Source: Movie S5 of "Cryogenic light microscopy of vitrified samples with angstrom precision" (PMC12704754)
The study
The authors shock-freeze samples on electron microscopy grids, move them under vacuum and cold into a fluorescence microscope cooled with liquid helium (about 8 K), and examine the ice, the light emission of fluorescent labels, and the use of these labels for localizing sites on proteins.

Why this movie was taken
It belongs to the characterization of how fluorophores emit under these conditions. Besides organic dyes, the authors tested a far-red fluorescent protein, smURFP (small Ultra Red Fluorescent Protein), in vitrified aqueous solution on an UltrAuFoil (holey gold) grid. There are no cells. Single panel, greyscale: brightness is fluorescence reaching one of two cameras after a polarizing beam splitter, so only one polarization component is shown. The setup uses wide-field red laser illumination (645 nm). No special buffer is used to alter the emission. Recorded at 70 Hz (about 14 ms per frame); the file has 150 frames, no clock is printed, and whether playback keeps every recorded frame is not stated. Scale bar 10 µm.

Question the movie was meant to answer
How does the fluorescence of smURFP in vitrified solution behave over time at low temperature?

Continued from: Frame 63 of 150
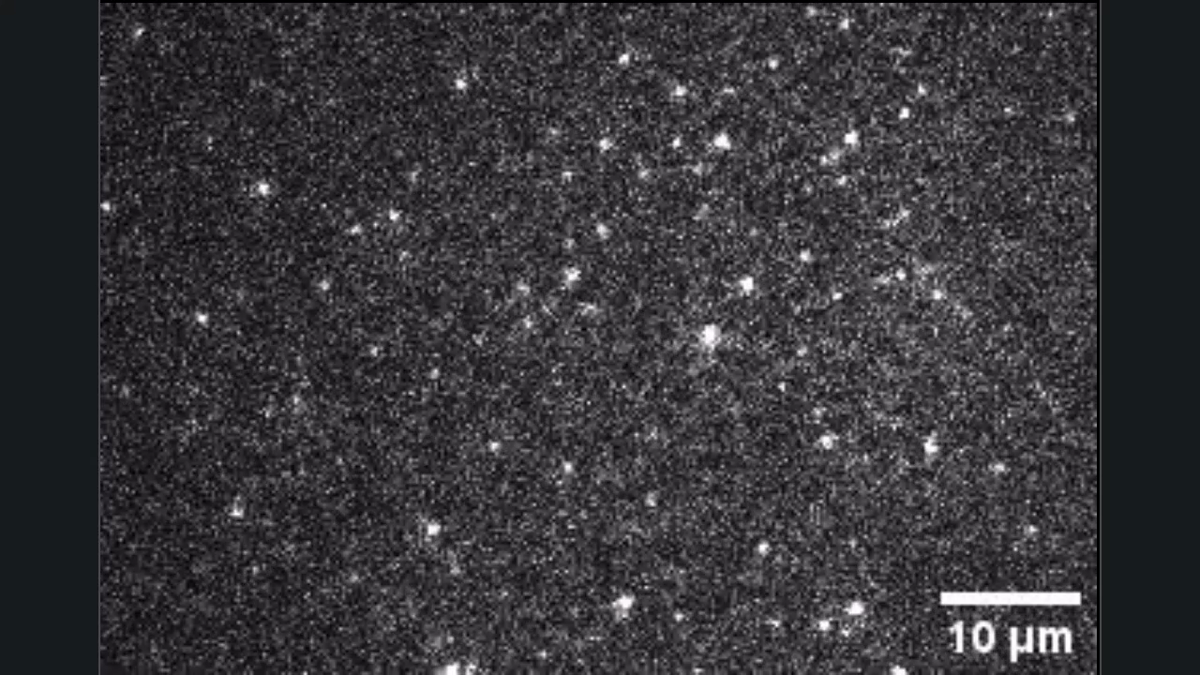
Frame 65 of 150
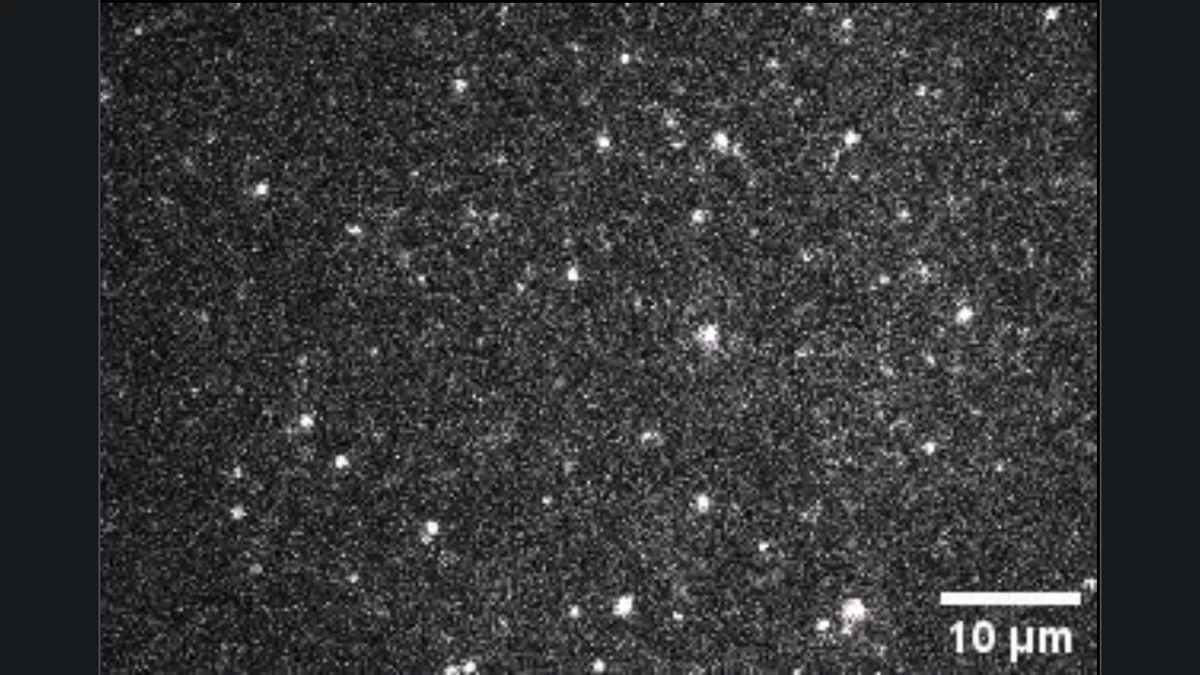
The smURFP emitters lose and regain emission within two exposures, so reversible dark states still dominate. A bottom-centre emitter falls to a faint remnant at frame 64 and is fully bright at 65, while a weaker one up and to its right nearly disappears and returns over the same frames. The site beside the scale bar brightens as they dim, so a shared laser fluctuation cannot explain the change.

Slower visits run alongside. The emitter above and right of the central-right spot weakens at 64 and is dark at 65, whereas the one about 12 µm below that spot, weak or dark since 57, switches on fully at 64 and stays bright at 65. Its roughly 0.1 s absence was trapping, not bleaching. A far-right emitter, faint at 63, is bright again by 65, so it too was only trapped.

At left, one emitter is lit at 64 and lost at 65 as another appears at 65 about 5.6 µm away, with a third lit between them in both frames. Immobilised proteins switching in turn explain this better than movement.

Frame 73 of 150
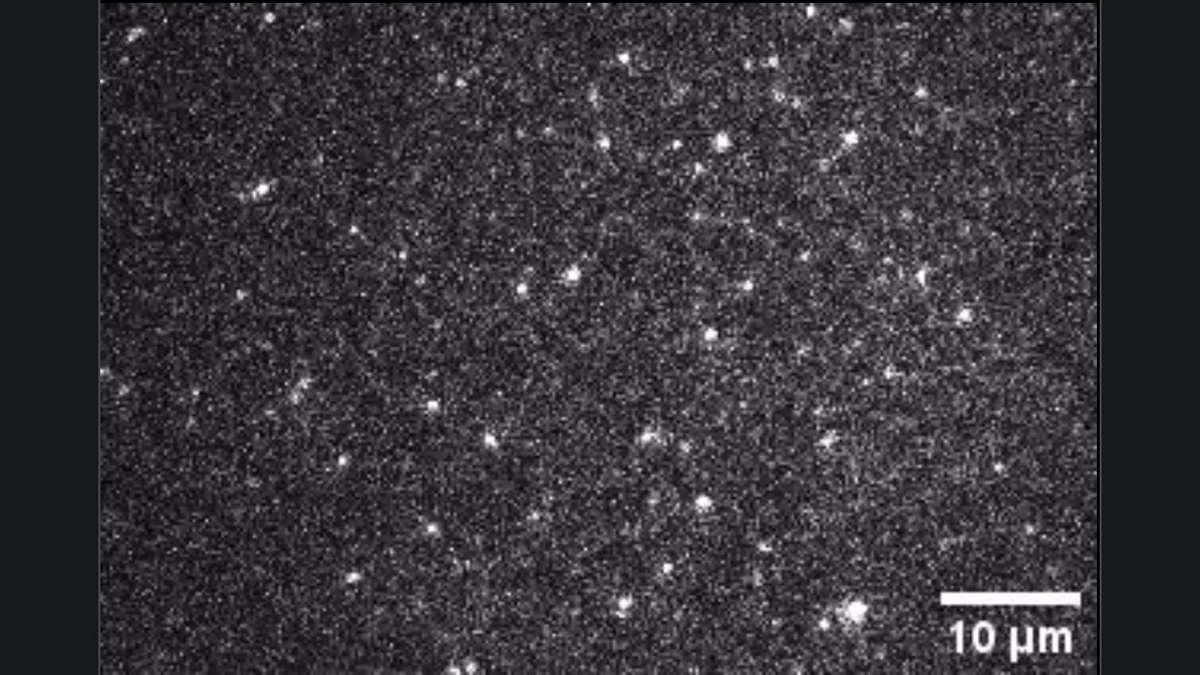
The smURFP emitters still return from their dark states after about a second of illumination, if no frames were dropped, so bleaching does not yet dominate. The site beside the scale bar, bright at frame 66, goes completely dark for one exposure at 67 and is back at 68, while the small emitter next to it stays lit, so the laser did not fail. Losing everything at once and regaining it together fits one dominant emitter, or clustered proteins quenched by one shared trap, better than independent chromophores; that must be weighed against its earlier half levels.

The bottom-centre emitter is lost at 67 and 68, faint at 69 and 70 and partly recovered from 71 to 73. It made a one-frame dip at 64, so the same place shows both short and longer dark visits. Slow recovery therefore need not mark a particular frozen pocket; one protein may have several dark states, or recover at random times.

A site to the right, dark at 65, flashes at 66, 69, 71 and 73. Above and right of the central-right spot, two emitters about 1.6 µm apart shine together at 72, but only the lower remains at 73, again showing independent switching. Such uneven emission, without a special buffer, could help separate neighbouring labels.

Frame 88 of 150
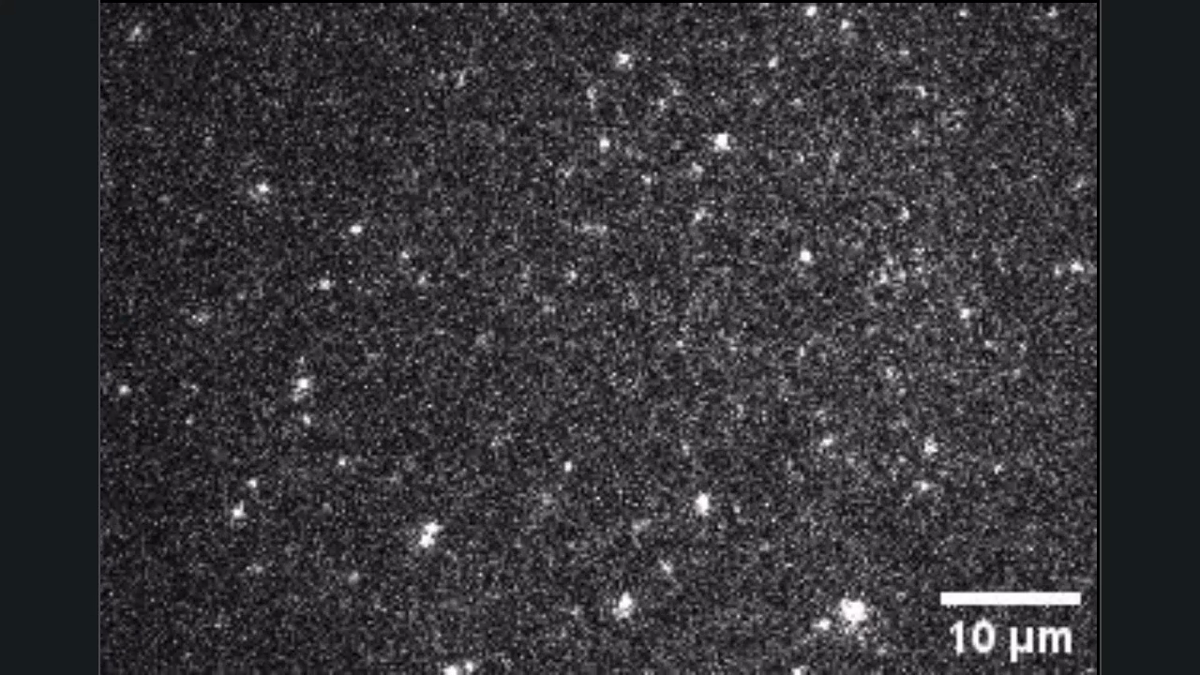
The smURFP emitters still exchange between dark and bright states, and two of the steadier ones now go dark. The central-right spot dims at frame 78, recovers at 81 and 83, weakens at 84 and is lost from 85 to 88, including its presumed neighbour; given its earlier recoveries, it may be trapped rather than bleached. In the upper right, an emitter that had shone with few dips since frame 19 weakens at 86 and is dark at 87 and 88. Slow bleaching may be starting, but long dark visits would look the same.

Other visits are much shorter. The bottom-centre emitter is weak or lost at 75, 77, 78 and 80, yet bright at 76, 79 and 81, then lit with varying strength to 88, so it is flickering between neighbouring exposures.

At lower left, a protein about 2.4 µm from its neighbour is lit at frame 83 and the neighbour at 85, then both show at 88, the nearer one bright. This coexistence supports two immobilised emitters switching in turn rather than one moving. Another site resolves into two lobes about 1 µm apart from 81 onward, so both neighbours are then on together.

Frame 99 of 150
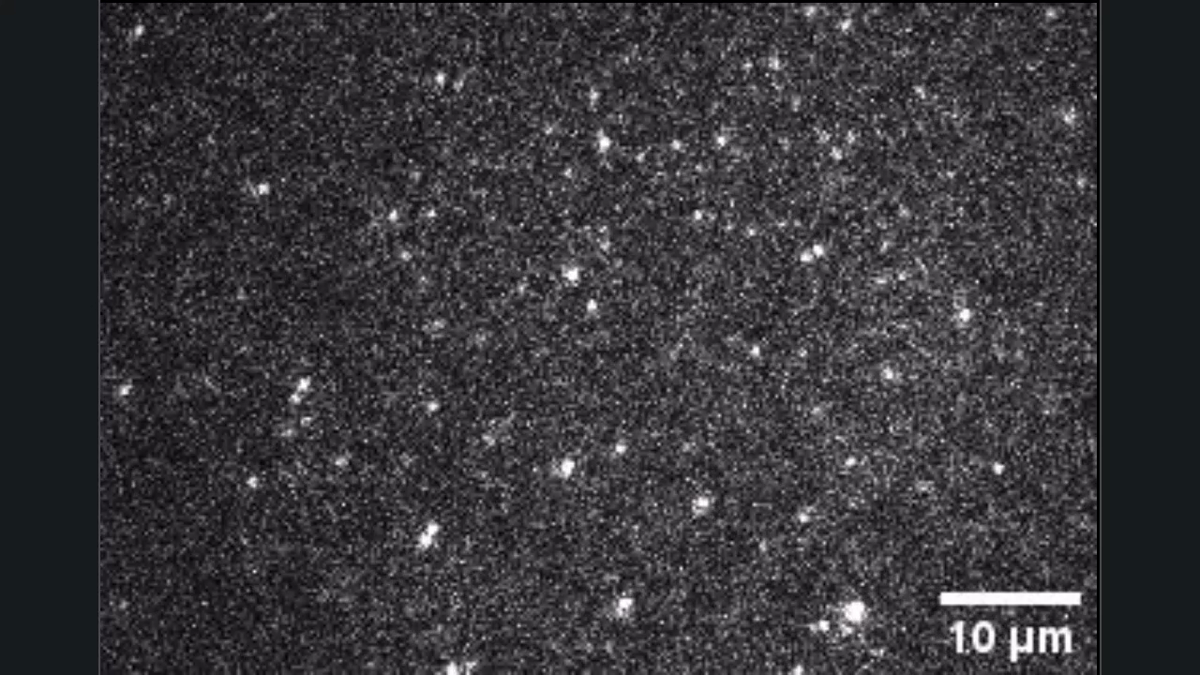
The smURFP emitters still exchange between dark and bright states over very different times. The central-right spot stays dark in every exposure from 88 to 99, already about 0.2 s since it was lost at 85, so it is either deeply trapped or bleached. The upper-right region meanwhile regains activity, weakening my suggestion that slow bleaching had begun. An emitter there, absent at frame 88, flashes at 91, is bright from 94 to 97 and dimmer at 99. Another, bright at 88, is missing or weak at 92 and 97 but returns at 99 beside a neighbour about 1 µm away. Some bleaching could still be hidden by new arrivals.

In the lower right, two sites about 2 µm apart dominate in turn: one at 92, the other at 93, the first again at 95 and 97, the second at 99. That distance far exceeds the nanometre range of energy transfer, so independent switching with chance alternation is the likely explanation.

The bottom-centre emitter weakens sharply at 93 between bright states at 92 and 95. Such reversible trapping keeps only part of the population lit, but repeated returns mean one protein can be detected many times.

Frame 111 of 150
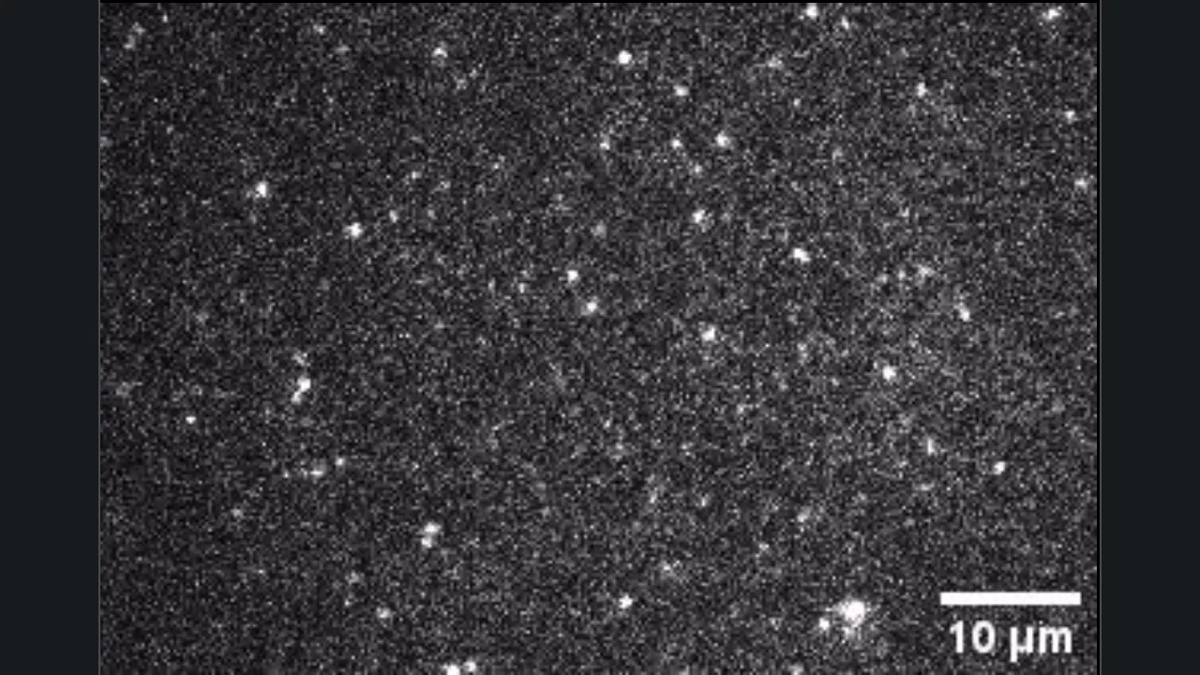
The smURFP proteins keep renewing their lit population as emitters return from dark states, some after long absences. The central-right spot, dark in every exposure from 85 to 110, switches on at 111 at the same place. If no frames were dropped, that dark visit lasted about 0.37 s, far longer than the one-exposure dips, so even long silence is not proof of bleaching. Near the centre, another protein lit at 99 shows nothing clear from 101 to 110 and glows again at 111. Its neighbour about 2.7 µm away stays lit, so the trapping is local.

Short visits continue beside these. The bottom-centre emitter is nearly lost at 102, 103 and 105, but bright at 104 and 106 and lit from 108 to 111. The emitter 12 µm below the central-right spot, bright until 110, dims sharply at 111. One at upper left is lit at 107, faint at 109 and bright again at 111.

Below centre, one bright emitter is gone from 101 onward, and the upper-right emitter that had flickered since 88 is also dark from 101 to 111; these may be trapped or bleached. A reservoir of dark proteins probably replaces the losses, so a steady number of spots cannot by itself rule out slow bleaching.

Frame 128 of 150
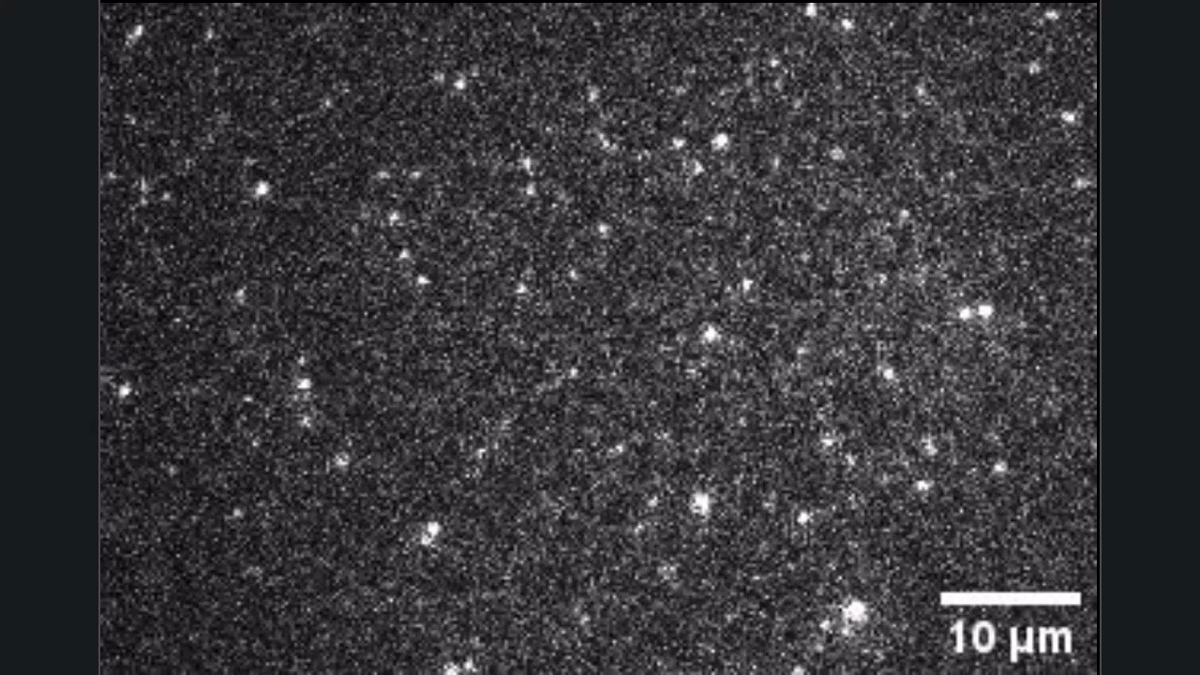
The smURFP emitters still recover after about 1.8 s of illumination, if no frames were dropped, so reversible trapping continues alongside possible bleaching. The central-right spot, back at 111, stays lit to 128. About 12 µm below it, the emitter that dimmed at 111 is bright again from 112, with one weaker exposure at 122, so that loss was a single dip.

The pair near the centre, 2.7 µm apart, is lit at 111, weak or missing at 114, lit at 117 and lost by 119. They are too far apart for energy transfer and other emitters stay lit, so this match is probably chance. At far right, a second protein lights by 128 about 1.6 µm from one already on, so both are visible together.

Above and right of the central-right spot, the bright, elongated site of 111 weakens, but an emitter stays at that place: it is lit at 114, 117, 119 and 125 and faint at 128, and at 125 a neighbour about 1 µm away shines with it. The bottom-centre emitter flickers, lost at 120, lit at 122, 124 and 127, and dark at 128. Neither has bleached on this evidence. The upper-right emitter lost at 101 is still dark, now for about 0.4 s.

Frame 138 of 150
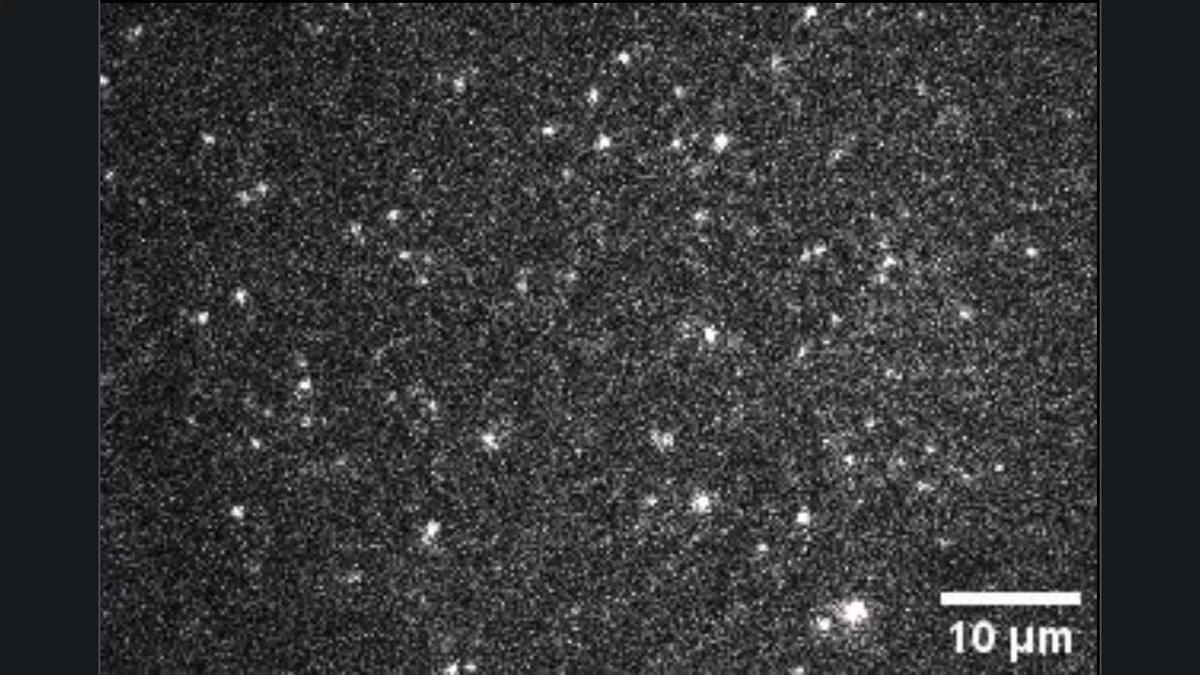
The smURFP emitters keep cycling through reversible dark states after nearly 2 s, if no frames were dropped. Above and right of the central-right spot, two proteins about 1.1 µm apart are lit at frame 131, one gone and one weak at 133; one shines alone at 135, and both are back at 138. Their return at the same places fits trapping and recovery in rigid ice.

At lower left, two emitters about 2.7 µm apart behave differently. The upper stays lit throughout, while the lower switches, faint at 128, bright at 131, dim or dark from 132 to 135, bright at 136 and dim again by 138. The upper one's steadiness shows that the pair does not take turns; each protein switches by itself, as expected at a distance that rules out energy transfer.

Of the far-right pair seen at 128, one is lost afterward, while the other reappears at 131, 135 and 136, then dims. The site beside the scale bar stays bright as a neighbour about 2.7 µm away strengthens by 138. Arrivals still offset losses, so bleaching is not evident, though a dark reservoir could hide it.

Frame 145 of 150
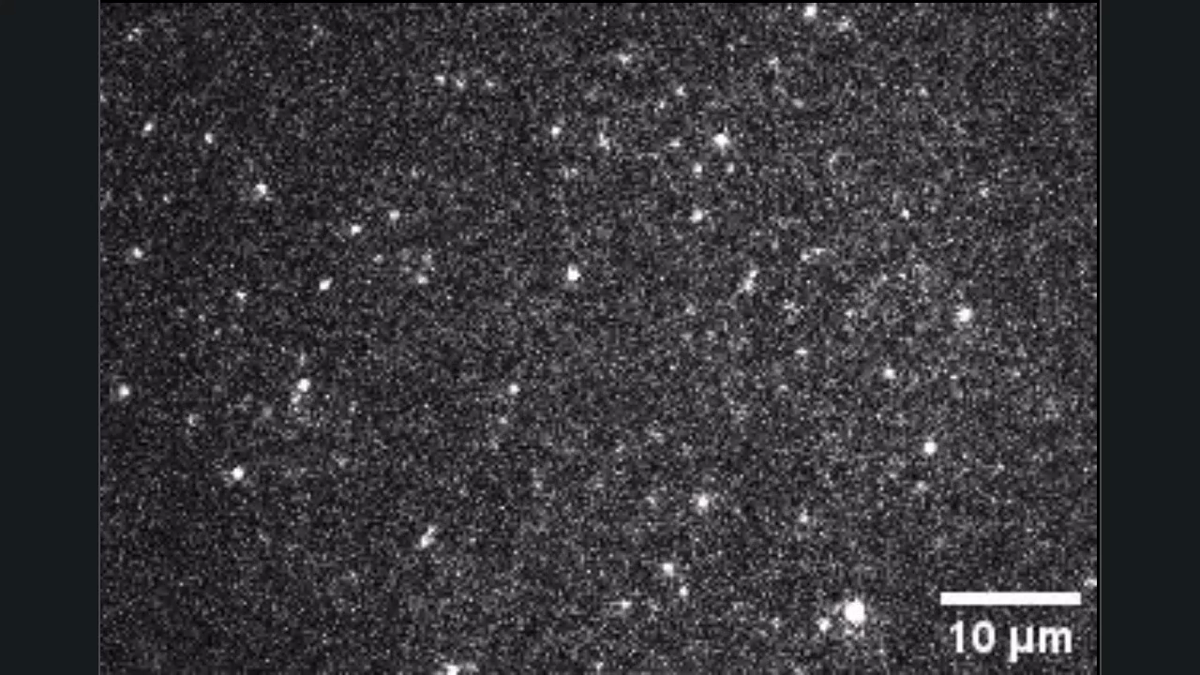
The smURFP emitters keep entering and leaving dark states until the end of the recording, about 2 s if no frames were dropped. A central-right emitter stays lit from frame 138 to 144 and is gone at 145, while the one about 12 µm below it remains on, only weaker. So sudden a loss fits one dominant chromophore becoming trapped or bleached; nothing here tells which, although this site has recovered from long darkness before.

To the lower right, an emitter that is bright at 141 and 143 misses one exposure at 144 and returns at 145, showing that brief, reversible trapping persists. Near the bottom centre, one site flares at 144 and fades at 145 as another, about 4 µm away, brightens. The second was already faintly lit, which argues against movement.

At far right, two emitters about 1.6 µm apart shine together at 144. They stand at the same two places as the pair seen at 128, so the missing one was trapped, not bleached. The site beside the scale bar stays bright. Overall, reversible switching still dominates, with slow bleaching not excluded.

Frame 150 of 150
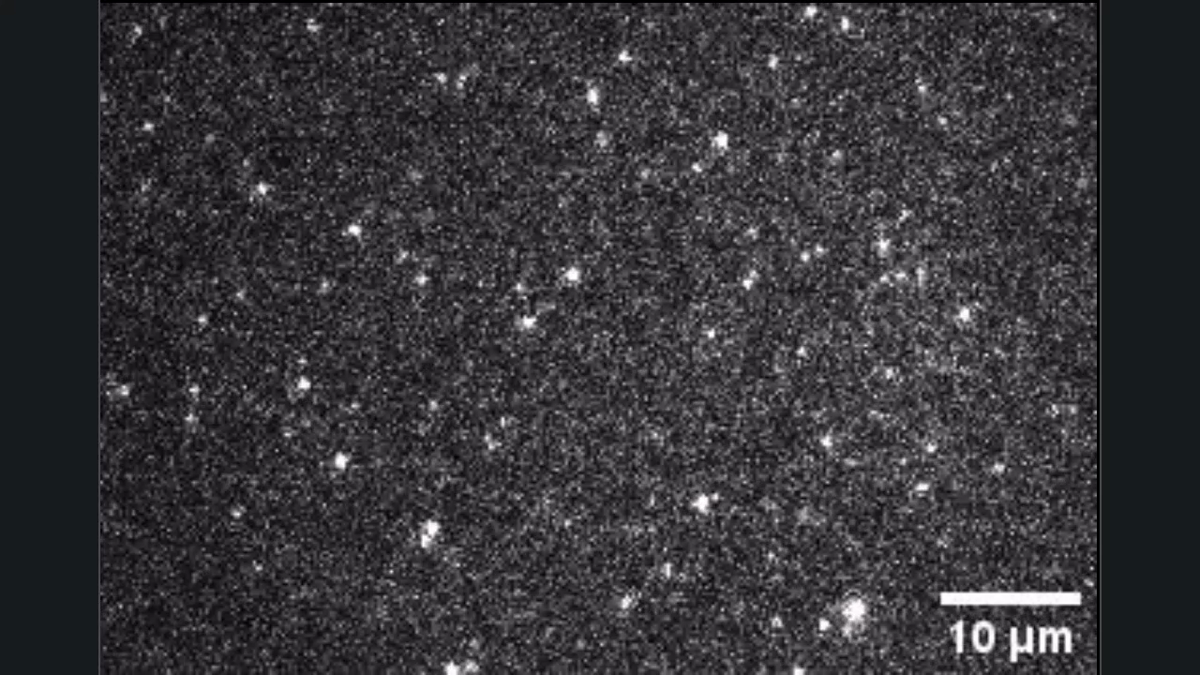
The smURFP emitters are still switching reversibly as the recording ends, after about 2.1 s if no frames were dropped. The central-right emitter lost at frame 145 is faint at 146, bright at 147 and 148, then weak again. It was therefore trapped, not bleached, and its intermediate levels suggest switching within exposures or more than one chromophore.

The emitter 12 µm below it stays lit and gains a neighbour about 1 µm away by 148, while a site farther down is missing from 147 to 149 and faintly returns at 150. In the lower right, another is bright at 147, dark at 148 and 149, and barely back at 150.

Near 8 K, then, smURFP blinks without a special buffer, with dark visits from one exposure to many. Charge-separated or frozen conformational states remain plausible, but this movie cannot identify them. Fixed, reappearing positions suit repeated localization; slow bleaching could still be masked by dark proteins switching on.

